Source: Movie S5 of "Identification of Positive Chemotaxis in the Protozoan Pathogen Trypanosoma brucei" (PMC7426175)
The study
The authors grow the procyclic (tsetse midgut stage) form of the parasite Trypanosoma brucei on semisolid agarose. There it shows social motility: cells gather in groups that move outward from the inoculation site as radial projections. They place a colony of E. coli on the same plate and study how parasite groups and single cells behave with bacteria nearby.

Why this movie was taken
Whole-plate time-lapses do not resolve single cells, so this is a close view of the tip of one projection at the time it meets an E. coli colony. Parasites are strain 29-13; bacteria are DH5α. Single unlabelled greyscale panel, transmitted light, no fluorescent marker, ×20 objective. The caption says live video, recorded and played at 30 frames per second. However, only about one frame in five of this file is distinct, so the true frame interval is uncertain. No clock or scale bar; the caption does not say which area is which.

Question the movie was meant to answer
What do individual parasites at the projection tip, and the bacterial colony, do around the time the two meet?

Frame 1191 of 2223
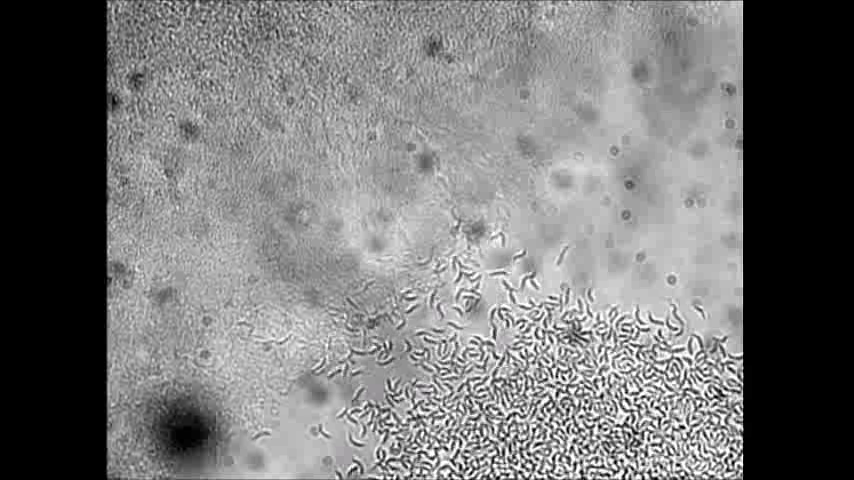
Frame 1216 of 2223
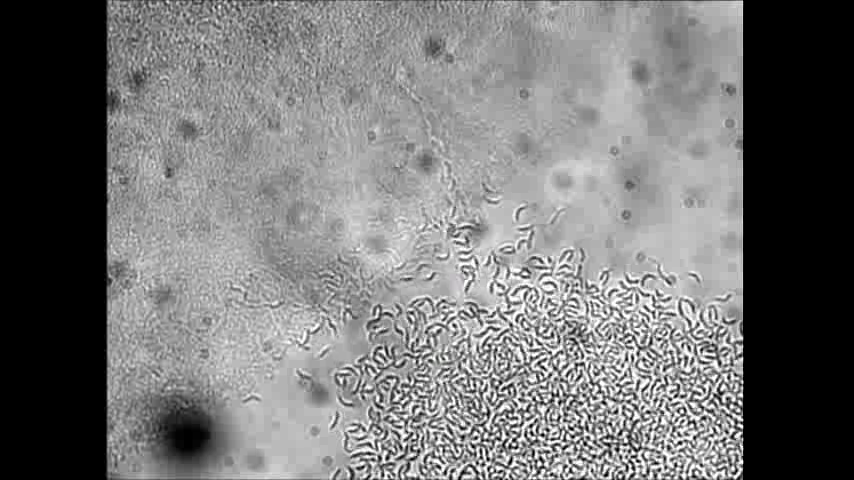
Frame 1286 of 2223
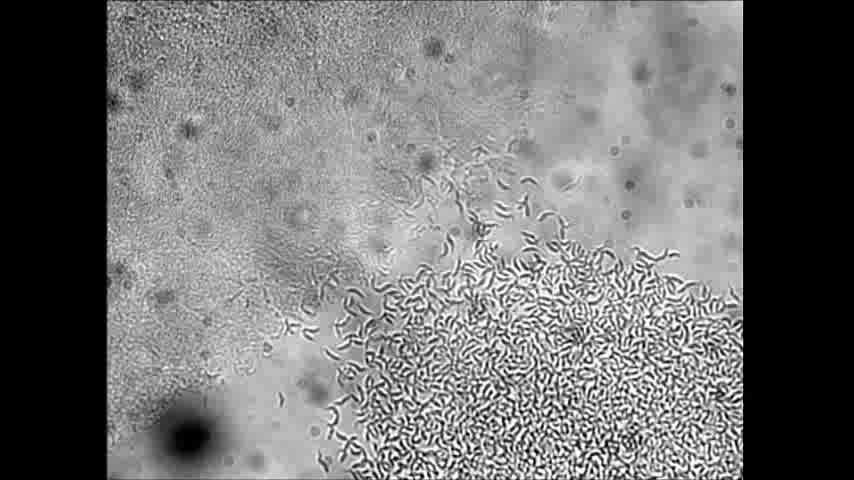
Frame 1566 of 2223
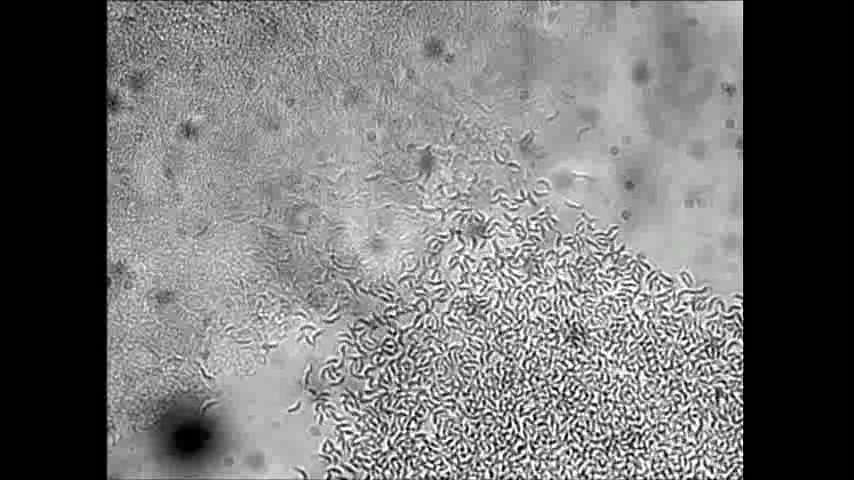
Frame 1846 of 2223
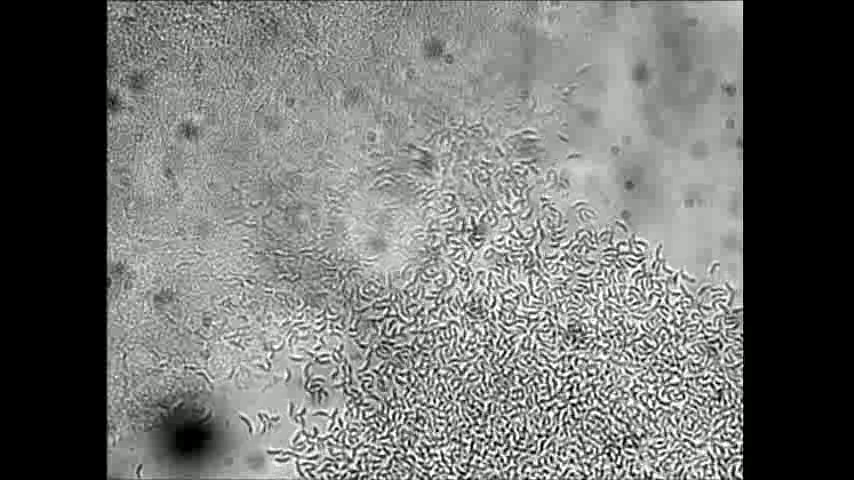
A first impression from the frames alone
Parasites enter the colony individually on a broad front and stay mobile there, without recoil. Seen: slender outlines appear within the sheet over a widening zone, with changing bends and positions. No aligned column forms, no cells visibly return, and the bacterial grain beyond the overlap stays in place. Inference: the parasites infiltrate among, above or beneath the bacteria rather than pushing the edge back. This contrasts with the avoidance between parasite projections reported in other work. Immediate contact toxicity and strong contact repulsion are both unlikely.

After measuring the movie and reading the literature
Parasites seep into the edge of bacterial colony
When a moving front of trypanosome parasites reaches a bacterial colony, single parasites enter its edge over a widening zone and keep moving while the bacteria ahead of them stay in place, which the source paper already reports; whether the parasites slow down inside is not settled.

The test that matters most for anything beyond the paper failed. My tracks suggested that parasites slow inside the bacterial sheet (4.0 against 10.2 px per 36 file frames). When I placed real rim cells on still bacterial grain and tracked them again, they fell to 1.6-2.2 px. The tracker, not biology, can make that difference, so I withdraw it.

What remains is net entry. The stage is moved repeatedly, and the apparent retreat and return of the front at frames 1036-1216 is mostly that. In the still stretch, 1313-2221, the zone of moving parasites inside the former sheet grew about 2.5-fold while the far sheet was steady, and the grain beyond kept its pattern (correlation 0.81 over 400 file frames). Movie S6 shows the same influx with a flat control colony. That is two of two contact movies, one event each.

Two negatives in the first reading are too strong. Of 304 in-sheet tracks, 84 went outward and 23 back by more than 5 px; returns were still a smaller share than at the bare rim (25 out, 18 back, of 75). So some return is likely, recoil is not, and grain contamination limits both counts. One single-file chain runs into the sheet at 1189-1229, so alignment does occur, at least once.

One result survives the implant control: image change in the overlap is slower (0.68/0.47/0.25 at 4/8/16 file frames in the late notch) than for contrast-matched rim cells on grain (at most 0.54/0.26/0.07). Hindered parasites would do this, but so could bacteria being slowly shuffled, and cell density is not controlled; in S6 the change speeds up as the zone fills.

Seen: net plan-view entry, stillness beyond, continued movement. Untested: depth, obstruction, attractant-driven swimming, viability over hours. Parasites may lie over, under or among bacteria.

The source paper states that individual parasites move directly into the colony and spread as they infiltrate it, citing this movie and S6. Its figures plot single-cell motion only before impact; the others I viewed concern whole projections or the chemotaxis assay. Out-and-back scouts, stops and brief alignment at rims are known without bacteria. The finding is therefore in the source paper, and the remainder is a weak lead.

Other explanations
1. Parasites swim in a fluid film over or under undisturbed bacteria (about 45%; compatible with net entry in plan view). For: grain beyond is unmoved; outlines in the sheet are faint and altered in contrast. Against: slower image change and shared lines hint at obstruction, weakly. Undecided.
2. Parasites physically hindered by bacteria (about 40%). For: image change in overlap is slower than contrast-matched implanted rim cells. Against: tracked slowing is explained by grain; the overlap differs from rim and pack in cell density; in S6 the entry zone changes faster as it fills (lag-1 correlation 0.58 to 0.30), so density matters; tracks at the lower-left bare/dark-spot region were as slow (2.7 px, stalled 0.51), although that box is mixed with grain and a dark spot.
3. Attractant-constrained swimming as the cause of slower change (about 25%). For: paper finds lower MSD and linearity in attracted tips (linearity 0.110 against 0.174). Against: nearby rim and pack change faster in the same field. Not excluded.
4. Slow shuffling of bacteria by entering cells produces the slower image change, with parasites at normal speed (about 30%, overlaps 2). No test available without labels.
5. Stage motion or bacterial advance mimics entry (under 5%): sheet still from about frame 1250.
6. Strong contact repulsion (under 5%): net outward, with fewer returns than at the bare rim.

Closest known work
Nearest: PMC7426175, the source (passages and figures opened): same entry and spread, same movie; it measures cell motion only before contact. PMC7987620 (passages opened): cells in thin agarose collectives stop at the fluid border, reverse and briefly align; no bacteria. PMC2813273 (passages opened): 'scouts' move out and back, pseudopods form, groups avoid each other; no colony entry. PMC8807625 (passages opened): pH taxis, cites bacteria as attractants; no entry imaging. Left as new: only the slower image change in the overlap and one transient chain, both without a tested cause. No measurement of trypanosome motion inside a bacterial colony appeared in six searches.

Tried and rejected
Tracked slowing, stalls, lower linearity and in-sheet reversals: withdrawn, because rim cells implanted on still grain look as slow or slower. Front retreat at 1036-1216: stage motion. Raw frame correlation as evidence of slowing: raised by static grain; replaced by the background-removed version. Lane kymograph: inconclusive, dust and stage motion. Conversion to micrometres and seconds: no scale bar or sure frame interval.

